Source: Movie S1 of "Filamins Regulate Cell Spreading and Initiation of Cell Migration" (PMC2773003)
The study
Filamins are proteins that cross-link actin filaments and bind membrane receptors and signalling proteins. The authors deplete filamin A, filamin B or several filamins in cultured human cells, and use time-lapse imaging to test what this does to cell spreading and random migration.

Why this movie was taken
It is the test of losing filamin A alone. Wild-type HT1080 human fibrosarcoma cells and HT1080 cells with stable shRNA knockdown of filamin A (FLNaKD, less than 10% of the protein left) were mixed in one dish coated with 5 µg/ml fibronectin. Unattached cells were washed off 10 min after plating, and imaging began 1 h after plating (0 min on the clock): phase contrast, 10× objective, 1 frame per 5 min for 5 h. Cells were then fixed and stained for filamin A; this fluorescence image ends the movie (bright = filamin A). White outlines, in the last time-lapse frame and the stained image, mark FLNaKD cells. Scale bar 20 µm.

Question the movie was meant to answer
How do the movement and shape of FLNaKD cells compare with those of wild-type cells in the same field?

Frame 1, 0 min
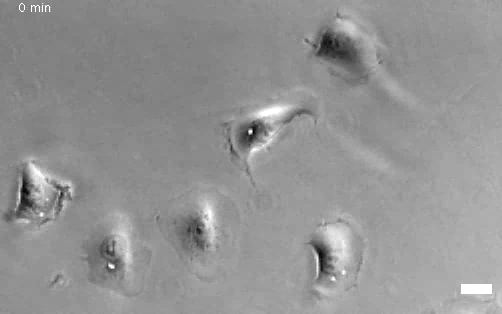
These HT1080 fibrosarcoma cells are crawling cells gripping fibronectin through integrins. In such cells, Arp2/3-branched actin typically pushes a thin lamellipodium forward, new adhesions anchor it, and myosin II contraction drags the body and peels off the rear. Filamin A, a V-shaped dimer, cross-links actin into an elastic network and ties it to integrin β tails and to regulators of Rho-family GTPases. Losing it could therefore soften the cortex, alter adhesion or disturb polarity, although filamin B may compensate. Mixing both cell types gives them the same substrate and medium, so differences should come mainly from the cells themselves.

One hour after plating, all six main cells have attached and spread, but to different forms. Two neighbours on the lower side have a thick central body ringed by a very thin lamella, suggesting spreading in most directions without a clear front. Another is already crescent-shaped, its smooth concave edge opposite a broad rounded margin, probably a contractile rear and a leading edge. The central cell is drawn out into tapering arms with concave edges between them, as expected where cortical tension pulls between adhesions. A single frame cannot show movement, and phase contrast does not reveal filamin A, so no shape can yet be assigned to the knockdown.

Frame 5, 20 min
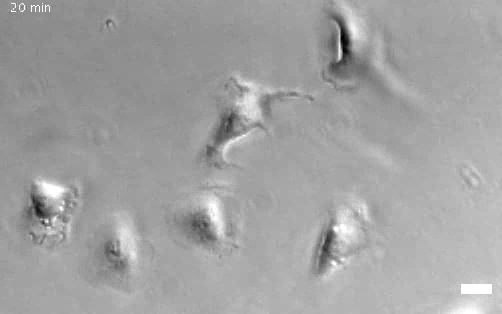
The cells are still choosing and re-choosing a front, and most of the change is in polarity rather than distance travelled. The crescent-shaped cell loses its concave edge within 5 min and ruffles there briefly. By 20 min it ruffles mainly on the far upper side and tapers opposite, so the rear inferred earlier was not stable. The top cell does the reverse, forming a smooth concave edge, probably where actomyosin tension exceeds protrusion. The leftmost cell shifts its ruffling to its lower margin and its body follows by roughly 10 µm.

The central cell pushes out ruffling lobes at two separate ends, while its right arm thins into a cord that has not yet let go. Competing fronts and slow rear release would both limit net movement. The two lower neighbours barely move, although the one nearer the centre keeps remodelling its lamella, so it is active without a lasting front. These differences could reflect filamin A loss or ordinary variation; genotype remains unknown.

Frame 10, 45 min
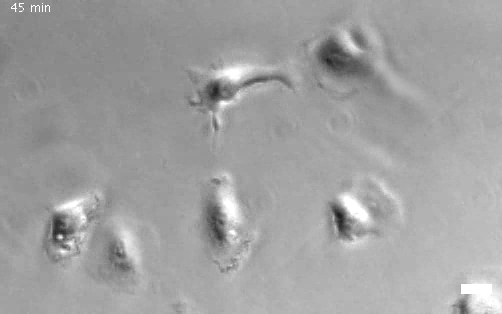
The central cell resolves its tug-of-war: one front wins and the losing end becomes a tail. By 25 min a broad lamella spreads from its upper lobe to the right arm, and the opposite lobe is drawn into a cord. Around 40 min the cord shortens sharply, leaving faint strands, probably retraction fibres, as its adhesions yield to contraction. The right arm, earlier read as an unreleased rear, was protruding again by 30–35 min, but it narrows once more as new projections grow on the left, so this polarity is also short-lived.

The right-hand cell keeps its lamella on the upper right and draws in its rear, advancing its body roughly 15 µm. The leftmost cell spreads a lamella upward at 30 min, loses it within 5 min, then shifts toward its neighbour. The lower-centre cell elongates with ruffles at both ends, whereas that neighbour stays spread and nearly still. Persistence now separates these cells, but genotype remains unknown.

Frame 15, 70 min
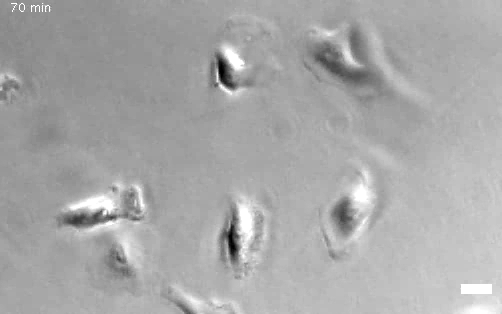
Two cells now turn competing protrusions into a single front-rear axis, while a third loses its axis. The central cell drops its left-hand projections and draws in the right arm, as ruffling gathers on the upper right. By 65 min a broad lamella fans out there opposite a taut concave rear, and by 70 min the tail has collapsed into a compact body. The rear comes forward roughly 20 µm in about 10 min, probably because contraction finally overcomes the tail's adhesions. The leftmost cell holds one ruffling front above its neighbour for the whole interval, then withdraws its lower lobe and stretches behind that front.

The right-hand cell's lamella instead swings to the upper left, surrounds the body by 65 min, then gives way to an elongated shape, so its earlier persistence did not last. The lower-centre cell withdraws its upper end and ruffles along its right flank. The top cell and the leftmost cell's neighbour barely travel. Genotype remains unknown.

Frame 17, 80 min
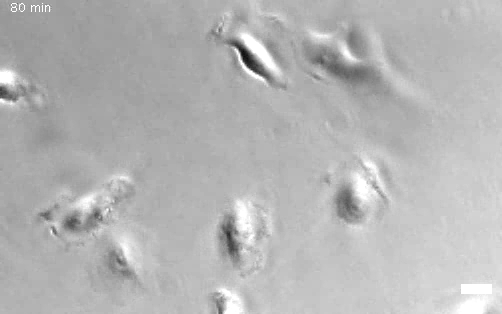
The central cell keeps the front it chose earlier, and its body now follows: it moves roughly 15–20 µm to the right in 10 min. Having pulled in its tail, it lengthens crosswise to this direction, with a smooth lower-left rear opposite ruffles on the upper side. This is probably a contractile actomyosin rear behind a broad lamellipodium. A new ruffle at its upper-left end could yet turn it.

The leftmost cell does the opposite. Its tapered rear starts ruffling at 75 min, and by 80 min the cell has flattened, with protrusions at both ends and along the lower margin, so its single axis did not last. The right-hand cell regains an axis: its lower end retracts about 20 µm as ruffling gathers on the upper right. The lower-centre cell widens its right-flank lamella but hardly advances. The top cell and the leftmost cell's neighbour stay nearly still. Genotype remains unknown.

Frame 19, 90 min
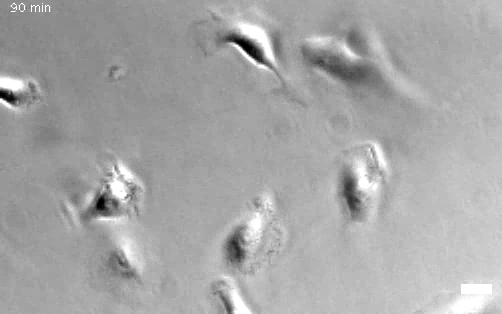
The leftmost cell recovers the axis it had lost: its lower-left end withdraws more than 20 µm by 85 min, ending the two-ended spread. By 90 min its body has moved roughly 20 µm toward the upper right, with dense ruffles ahead of a straight, probably contractile lower edge and faint strands, perhaps retraction fibres, at the left. Spreading at its rear was therefore a brief interruption of its persistence.

The central cell does turn, as its new ruffle hinted. That ruffle opens into a thin lamella at the upper-left end, but the opposite end also lengthens, putting out a small foot at 85 min and then a slender process. This is extension rather than rear release, so the ends compete again and the body shifts only about 10 µm.

The right-hand cell holds its upper-right front and advances about 10 µm. The lower-centre cell pushes out its right-flank lamella and a new upper lobe. The top cell and the leftmost cell's neighbour still barely travel. Genotype remains unknown.

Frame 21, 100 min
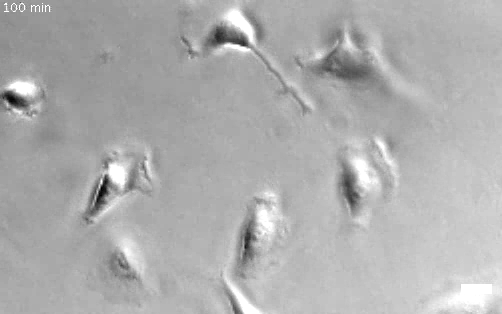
The central cell turns its slender process into an anchored tail: the small foot at its tip advances slightly by 95 min and then holds, while the body retreats about 15 µm upward and away. The process lengthens from roughly 32 to 55 µm, and most of this further growth is stretching behind a departing body, whereas up to 90 min its tip had itself advanced. Strong tip adhesion probably outlasts contraction, as it would in a cell slow to release its rear. The upper-left lamella spreads further at 95 min, then by 100 min its edge folds into a short ruffle that remains ahead of the body, so the front opposite the tail persists.

The leftmost cell keeps its axis. Its tail end is nearly fixed and tapers, while a thin lamella fans out beyond the body with a ruffle at its edge. The lower-centre cell finally advances, its left side drawing in by about 10 µm towards its right-flank lamella. The end of another cell at the lower border reaches it at 95–100 min, so contact may contribute. The right-hand cell pushes a ruffled lamella away from its body, which hardly follows.

The top cell draws into a concave-sided triangle without travelling, probably through cortical tension. The leftmost cell's neighbour remains still. Genotype remains unknown.

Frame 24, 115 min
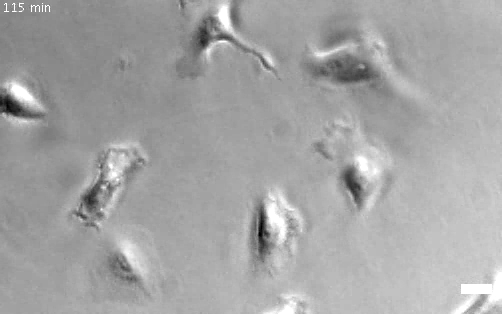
The central cell now releases the tail I thought might hold it back. The tip slides about 10 µm toward the body in each 5 min, so the process shortens from roughly 55 to 40 µm while the body shifts about 10–15 µm leftward. This slide suggests that adhesions at the tip yield progressively under contraction, and weakens my suggestion of a persistently slow-release rear. The thin lamella opposite the tail spreads again, strengthening the front-rear axis.

The leftmost cell loses its axis again: its fan folds into ruffles, collapses by 110 min, then re-forms as ruffling also starts at the former tail. The right-hand cell swings its protrusion to the upper left and draws in its lower foot, yet its body hardly moves. The lower-centre cell is steadier, its rear advancing about 10 µm behind right-flank ruffles. The cell at the lower border tapers into a thin tail as it draws away, and by 115 min ruffles are seen on its far side. The top cell trades its peak for a concave upper edge without travelling, and the leftmost cell's neighbour stays still. Genotype remains unknown.

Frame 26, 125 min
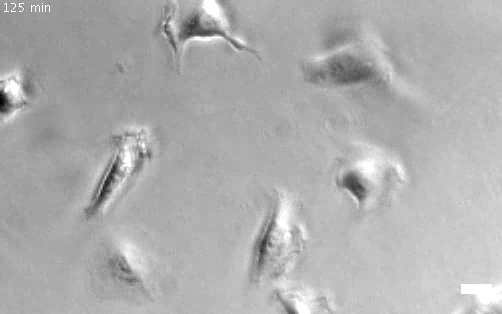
The leftmost cell regains its single axis: ruffling at the former tail stops by 120 min, and that end narrows to a taper. The ruffled front gains roughly 10 µm by 125 min while the tail advances only about 5 µm, so the cell lengthens. For the second time a brief rear protrusion fails and the same front wins, suggesting that its polarity is damped rather than lost.

The central cell keeps reeling in its tail, now about 27 µm long, confirming progressive release. Its lamella opposite the tail collapses into a pointed arm, while ruffling appears along the upper-left flank. The edge between the two arms is smooth and concave, probably under actomyosin tension.

The right-hand cell swings its ruffling from upper left to right, again with little body movement. The lower-centre cell elongates and shifts about 10 µm downward, towards a cell entering below. The top cell and the leftmost cell's neighbour stay nearly still. Genotype remains unknown.

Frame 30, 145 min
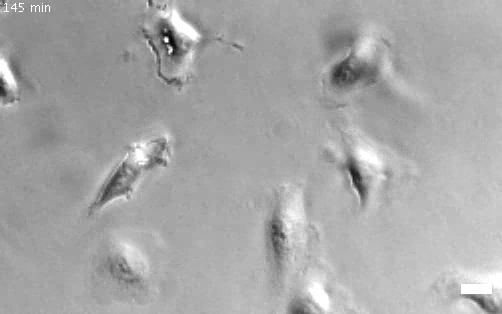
The central cell turns a pinned, two-armed shape into a single broad front. From 130 min its pointed arm fans into a thin lamella, and by 145 min this has a folded, ruffling edge where the concave contractile edge had been. The body moves roughly 20–25 µm down and to the left. The opposite tail thins to a strand whose tip slips about 10 µm between 135 and 140 min, then holds. Its adhesion therefore yields in steps, too weakly to stop the cell.

The leftmost cell steers around an anchored tail: its front swings roughly 20 µm to the right while the tail stays put, and ruffling along the flank at 135–140 min again dies away.

The top cell, previously nearly still, withdraws its left end by about 15 µm, then ruffles along its lower margin. The right-hand cell extends towards it while keeping a right-hand lamella, so its fronts still compete. The lower-centre cell draws its left flank in by about 10 µm. The leftmost cell's neighbour loses its lower-right point but stays put. Genotype remains unknown.

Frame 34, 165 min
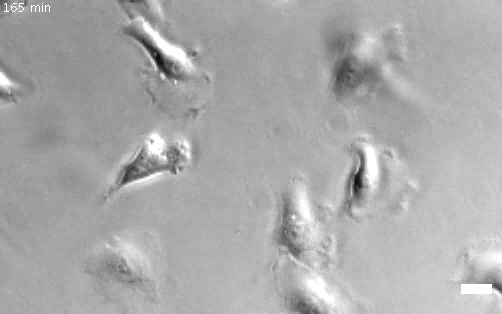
The central cell completes its rear release and commits to a broad new front. Its tail tip creeps inward at first, then slides roughly 25 µm toward the body between 155 and 165 min, leaving only a small remnant beside it. Meanwhile its lamella swings from the lower left to the lower right and its edge advances about 20 µm, while the body elongates across it behind a smooth, probably contractile edge. Protrusion leads; the body has hardly followed yet.

The right-hand cell withdraws its projection toward the top cell and builds one wide lamella on the right, so its competing fronts resolve, again without much travel. The leftmost cell keeps its axis: its front ruffles onward and its tail, anchored until about 155 min, then advances roughly 10 µm.

The lower-centre cell draws up its lower end by about 20 µm as the cell below spreads against it, perhaps contact-induced retraction. The top cell ruffles at its upper right without travelling, and the leftmost cell's neighbour stays put. Genotype remains unknown.

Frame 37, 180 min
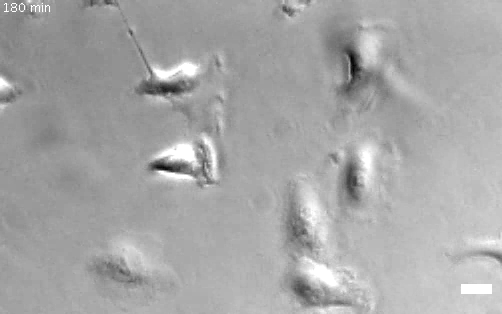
The leftmost cell turns protrusion into travel. Its once-anchored tail snaps in by roughly 25 µm by 170 min, probably as contraction breaks its last adhesions. The front then moves steadily on, and by 180 min the body is about 20 µm further along, compact and wedge-shaped behind a broad ruffled band.

The central cell's body now follows its lamella, as it had not by 165 min, swinging round and shifting roughly 15–20 µm. Its upper-left end draws out into a thin, beaded strand about 50 µm long, probably a retraction fibre or a tether to the cell beyond. The strand still holds but does not stop the body, while the lamella turns toward the right.

The right-hand cell loses most of its wide lamella by 175 min and puts out a small upper-left projection, so the front I called resolved was temporary. The lower-centre cell loses its right-flank ruffles as the cell below shifts up against it and ruffles away to the lower right. The top cell forms a smooth concave edge again at 170 min, as it did early on, but it and the leftmost cell's neighbour barely travel. Genotype remains unknown.

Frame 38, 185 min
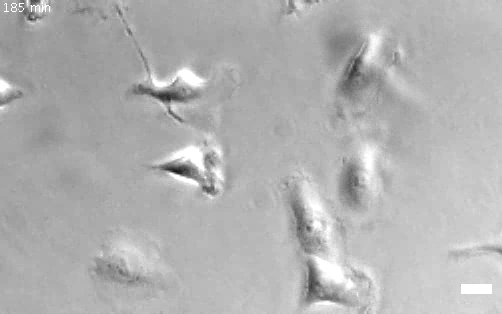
The central cell's broad front partly fails: the lower part of its lamella fades and its near border condenses into a kinked process roughly 15–20 µm long, while a faint lamella persists at the upper right. Actin-supported protrusion has probably collapsed around a lingering adhesion. The loss begins beside the leftmost cell's advancing ruffles, so contact-induced retraction is possible, though this cell has dropped fronts when alone. Its long strand still holds but bends slightly, suggesting less tension.

The leftmost cell keeps its axis: its front gains about 5 µm, its ruffled band breaks into patches, and its tail draws in to a fine point.

The right-hand cell loses its upper-left projection and spreads thinly without travelling. The lower-centre cell ruffles at its upper end, opposite the cell below, whose left side draws in by about 10 µm into a taut edge behind its ruffled right front. The top cell ruffles at its right; the leftmost cell's neighbour stays put. Genotype remains unknown.

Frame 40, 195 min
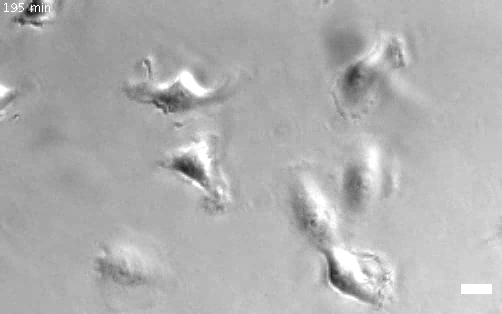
The central cell loses its last long tether but gains no clear front. The kinked process is drawn in by 190 min, leaving a speck beside the cell. The roughly 50 µm strand then goes between 190 and 195 min, leaving a hooked stump of about 12 µm. This suggests that the strand detached or broke and recoiled, so it probably still carried some tension. The right lamella spreads at 190 min but narrows to a tapered arm as the left end widens, so the two ends compete again and the body barely moves.

The leftmost cell pulls in its tail by roughly 15 µm, then a short point reappears there. Its broad ruffled front splits, and the lower part draws out about 10 µm, perhaps starting a turn.

The cell below sweeps in its left corner by about 20 µm behind a ruffled front advancing roughly 10 µm. The lower-centre cell's end tapers towards it, probably pulled through contact. The top cell protrudes at opposite sides; the right-hand cell ruffles on its right and the leftmost cell's neighbour stays put, none travelling. Genotype remains unknown.

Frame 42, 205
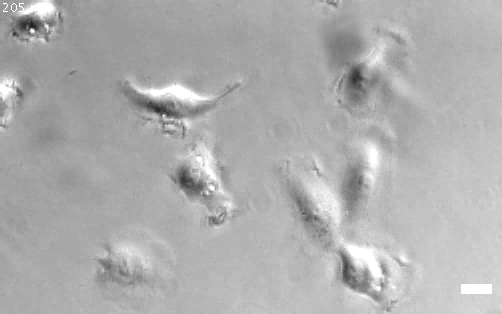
The central cell replaces its two competing ends with a crescent. It pulls in the hooked stump by 200 min, and the peaked upper edge settles roughly 5–10 µm between two upturned arms, probably under actomyosin tension. By 205 min the right arm has condensed into a spike, while small ruffles project from the convex side. That restores a possible front-rear axis, though the body has barely travelled.

The leftmost cell carries on its turn: its left tail draws in and its body compacts by 200 min, then flattens by 205 min, about 10 µm further down. The lower ruffles advance, but the upper end also spreads, so its front remains split.

The cell below advances roughly 10 µm behind a widening lamella. The lower-centre cell spreads a ruffled lamella at its far end while still touching it, so it probably stretches between opposing pulls. A cell that has crawled in from the upper-left border now shows its body, with a ruffled front along its lower margin. The right-hand cell loses its right ruffles and spreads thinly at the top; the top cell withdraws its lower rim. Neither travels, and the leftmost cell's neighbour stays put. Genotype remains unknown.

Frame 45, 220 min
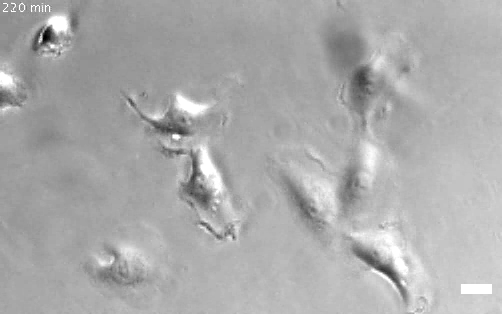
The leftmost cell resolves its split front in favour of the lower ruffles, which advance roughly 10 µm. Its upper end ruffles against the central cell's underside at 210 min, then narrows into a peak with a side process. Contact may have helped suppress that front.

The central cell's crescent axis holds: its body moves roughly 10 µm toward its convex side. The left arm spreads briefly, then thins into a cord, while the right spike withdraws about 20 µm by 220 min, leaving faint strands, probably retraction fibres.

The cell below fans out a broad lamella behind which a taut, concave edge forms. Its body shifts roughly 15–20 µm, its lower end draws out, and its link to the lower-centre cell thins or parts as the latter's end retreats.

The top cell narrows toward the right-hand cell and appears to meet it, without much body movement. The right-hand cell, lower-centre cell body and leftmost cell's neighbour barely travel. Genotype remains unknown.

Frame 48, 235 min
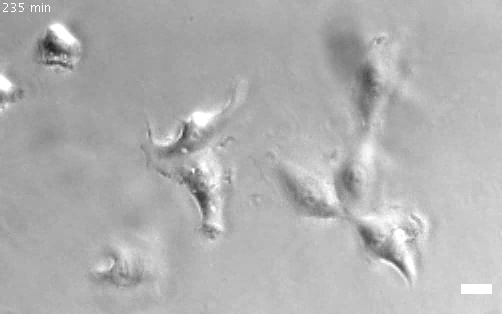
The leftmost cell abandons the front it had just chosen and tends toward the opposite polarity. By 225 min its lower lamella hollows into a concave edge between two ruffling corners, probably because protrusion fails there while the corner adhesions hold. That end then narrows to a stub roughly 12 µm wide, as the upper half broadens and ruffles along both flanks. Contact with the central cell therefore did not durably suppress protrusion at that end, as I suggested.

The central cell draws in its left arm, whose tip moves about 20 µm, and shifts its body roughly 10–15 µm. It also re-extends a curved arm at the upper right, where it had just withdrawn.

The cell below moves its ruffling to the upper right, then between 230 and 235 min snaps in its lower tip by at least 20 µm. Its thin link to the lower-centre cell persists, so it had not parted. The top cell's lamella expands at 230 min and shrinks again without carrying the body; the right-hand cell and leftmost cell's neighbour barely travel. Genotype remains unknown.

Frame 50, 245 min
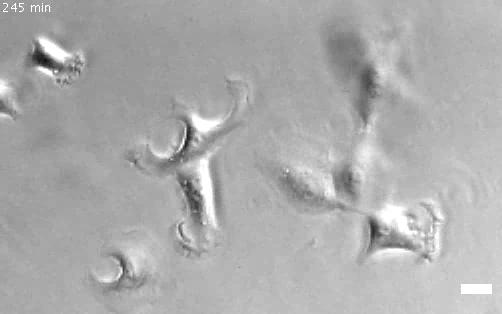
The leftmost cell returns to the lower front it had just abandoned, so I read a brief lapse as a reversal. By 240 min its upper flanks stop ruffling and ruffles reappear on the lower stub. By 245 min these open into a curled lamella roughly 15 µm further down, behind a body drawn into a straight column.

The cell below converts its drawn-out shape into a front-rear axis: its lower tip withdraws about 15 µm by 240 min, then a broad ruffled front advances roughly 10 µm to the right. Its left and lower edges become concave, probably under actomyosin tension, and its link to the lower-centre cell stretches into a thin tether.

The central cell extends its left arm roughly 10 µm and widens the tip of its upper-right arm around deepening concave edges, so competing ends hold its body. The leftmost cell's neighbour, long still, deepens a rounded concave edge, perhaps an emerging rear. The top, right-hand and lower-centre cells barely travel. Genotype remains unknown.

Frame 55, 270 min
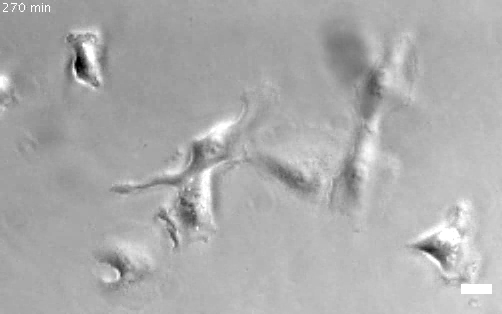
The cell below now becomes the clearest traveller, as rear adhesions give way behind a persistent front. Its tether to the lower-centre cell is gone by 250 min, its lower-left corner follows by 255 min, and the remaining tail holds until 260 min before being drawn in roughly 25 µm by 265 min. The body moves about 30 µm overall, suggesting that contraction breaks adhesions one by one.

The central cell loses its upper-left spike by 255 min, so the deep concave edge opens, probably as a pinned corner releases. Its left arm gains roughly 10 µm but thins to a cord, while a lamella spreads from the upper-right arm; the body still barely travels.

The leftmost cell's lower front condenses, spreads along both flanks, then folds into a side ruffle without advancing. The cell that entered at the upper left turns its front from lower right to upward, moves roughly 15–20 µm and pulls in its tail by 270 min. The lower-centre cell shifts roughly 10 µm towards the central cell and appears to touch it. The leftmost cell's neighbour stays put, so its concave edge was not a working rear. Genotype remains unknown.

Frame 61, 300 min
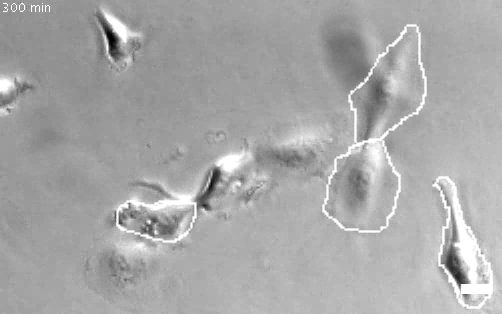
The outlines finally reveal genotype: the leftmost cell, the top cell, the right-hand cell and the cell below are the filamin A knockdowns. The central, lower-centre and upper-left cells and the leftmost cell's neighbour lack outlines, so should be wild type. Sustained travel and near-stillness therefore occur in both groups. Here, filamin A loss does not abolish ruffling, repolarisation or rear release, perhaps because filamin B or other cross-linkers suffice. A few cells cannot exclude a modest effect on speed.

Both groups stay active. The knockdown cell below withdraws its left corner by 280 min, then turns its front downward, drawing out a tail about 40 µm long as the body advances roughly 20 µm. The knockdown leftmost cell moves about 25 µm to the lower left, its trailing point still touching the central cell. The wild-type central cell withdraws its upper-right arm by 290 min and shifts a similar distance behind lower-right ruffles, leaving its left strand curved, probably slack. The wild-type lower-centre cell spreads toward the two right-hand knockdowns as its body moves roughly 15 µm away from the lower border. The wild-type upper-left cell swings its front from upward to lower right, while the leftmost cell's neighbour fills its concavity by spreading around 290 min.

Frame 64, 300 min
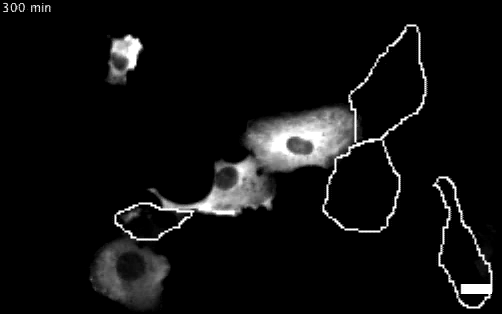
The filamin A stain supports the genotypes. The four outlined cells are almost dark, whereas the central, lower-centre and upper-left cells and the leftmost cell's neighbour stain clearly. The leftmost knockdown cell shows a faint patch and the cell below a fainter one, perhaps residual protein or background; the top and right-hand cells show none. The wild-type cells carry filamin A throughout the cytoplasm, with weaker signal over the nucleus. It is strong around the lower-centre cell's nucleus, partly because the cell is thicker there, and along the central cell's arm and lower border. That arm has a smooth concave edge, so it may be under tension rather than slack, as I suggested; some cells moved slightly before fixation, so stained and live edges do not match exactly.

Staining differs among wild-type cells: the nearly still neighbour is about half as bright as the central cell's body, while the compact, restless upper-left cell is bright. Both weakly travelling and far-travelling knockdowns lack most of the protein, so in this field filamin A level does not predict shape or motility. Losing it alone appears tolerated. In other work loss of either filamin A or filamin B alone left motility intact, and filamin B may compensate (PMC7714767), which this stain cannot test.

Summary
HT1080 cells crawl on fibronectin by ruffling forward, gripping through adhesions and contracting to free the rear. From 0 to 60 min most cells were spread but poorly polarised, and fronts often appeared and vanished within 5–20 min. The wild-type central cell repeatedly resolved competing ends into one front: it pulled in a tail at 65–70 min, travelled upward by 90–100 min, released another tail in steps by 165 min, then turned back. The leftmost knockdown cell held a front through brief rear ruffling at 80 and 115 min, snapped in its tail by 170 min, turned its front downward from 195 min, and kept that direction after a lapse at 225–235 min. The knockdown cell that entered from below freed successive rear corners at 245–265 min and moved about 95 µm net between 150 and 300 min. The leftmost cell's wild-type neighbour was the stillest (about 15 µm net). The top knockdown cell crept about 40 µm and the wild-type lower-centre cell about 75 µm, though both looked still over short intervals. Staining after 300 min confirmed the genotypes.

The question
FLNaKD and wild-type cells overlap in movement and shape: the movie shows no obvious defect from losing filamin A. From 0 to 300 min, net displacement was roughly 40–75 µm for the three knockdown cells present from the start and 15–75 µm for the three wild-type cells. Path lengths, taken at 30 min steps, also overlap: about 50, 75 and 180 µm for knockdown, and 35, 120 and 230 µm for wild type. Distance and direction are separate: the central wild-type cell had the longest path but ended only about 35 µm from its start. Both groups formed lamellae, ruffles, concave rears and tails (knockdown at 90, 165 and 220 min; wild type at 90, 165 and 300 min). The answer is partial: it argues against a gross defect, but with about four cells per group, several of them touching late on, it cannot exclude a modest change in speed or persistence. It fits other work in which losing filamin A or B alone spared motility while losing both impaired it (PMC7714767). In the companion movie of mixed single and double knockdowns, one outlined double-knockdown cell stays within about 5 µm for 5 h, but one cell is only an illustration.

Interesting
First, a failed rear protrusion twice left the leftmost knockdown cell's original front in place (80–90 and 115–125 min). A lasting rear signal, such as myosin activity, could store polarity without filamin A. Confidence is low, as this is one cell and its front later turned and lapsed; Rac and myosin reporters in many cells of both genotypes would test it.

Second, tails yielded in steps or sudden retractions in both genotypes (wild-type central, 115–165 min; knockdown leftmost, 165–170 min; knockdown cell below, 230–265 min). This contrasts with neutrophils, where filamin A loss impairs rear retraction through reduced RhoA and myosin activity (PMC3808352). HT1080 cells may have enough filamin B, or a different route to rear contraction. The retractions are clear, but the mechanism is inferred; paxillin imaging with traction-force measurement, plus filamin B depletion, could test it.

Third, wild-type filamin A staining varies: the still neighbour is about half as bright as the central cell's body, while the central cell's concave arm and lower border are bright. This could reflect expression differences and recruitment to tense edges. I am moderately sure of the variation but unsure of recruitment, because thickness also brightens signal and the brightest areas are saturated; confocal imaging with a volume marker, before and after myosin inhibition, would separate these.

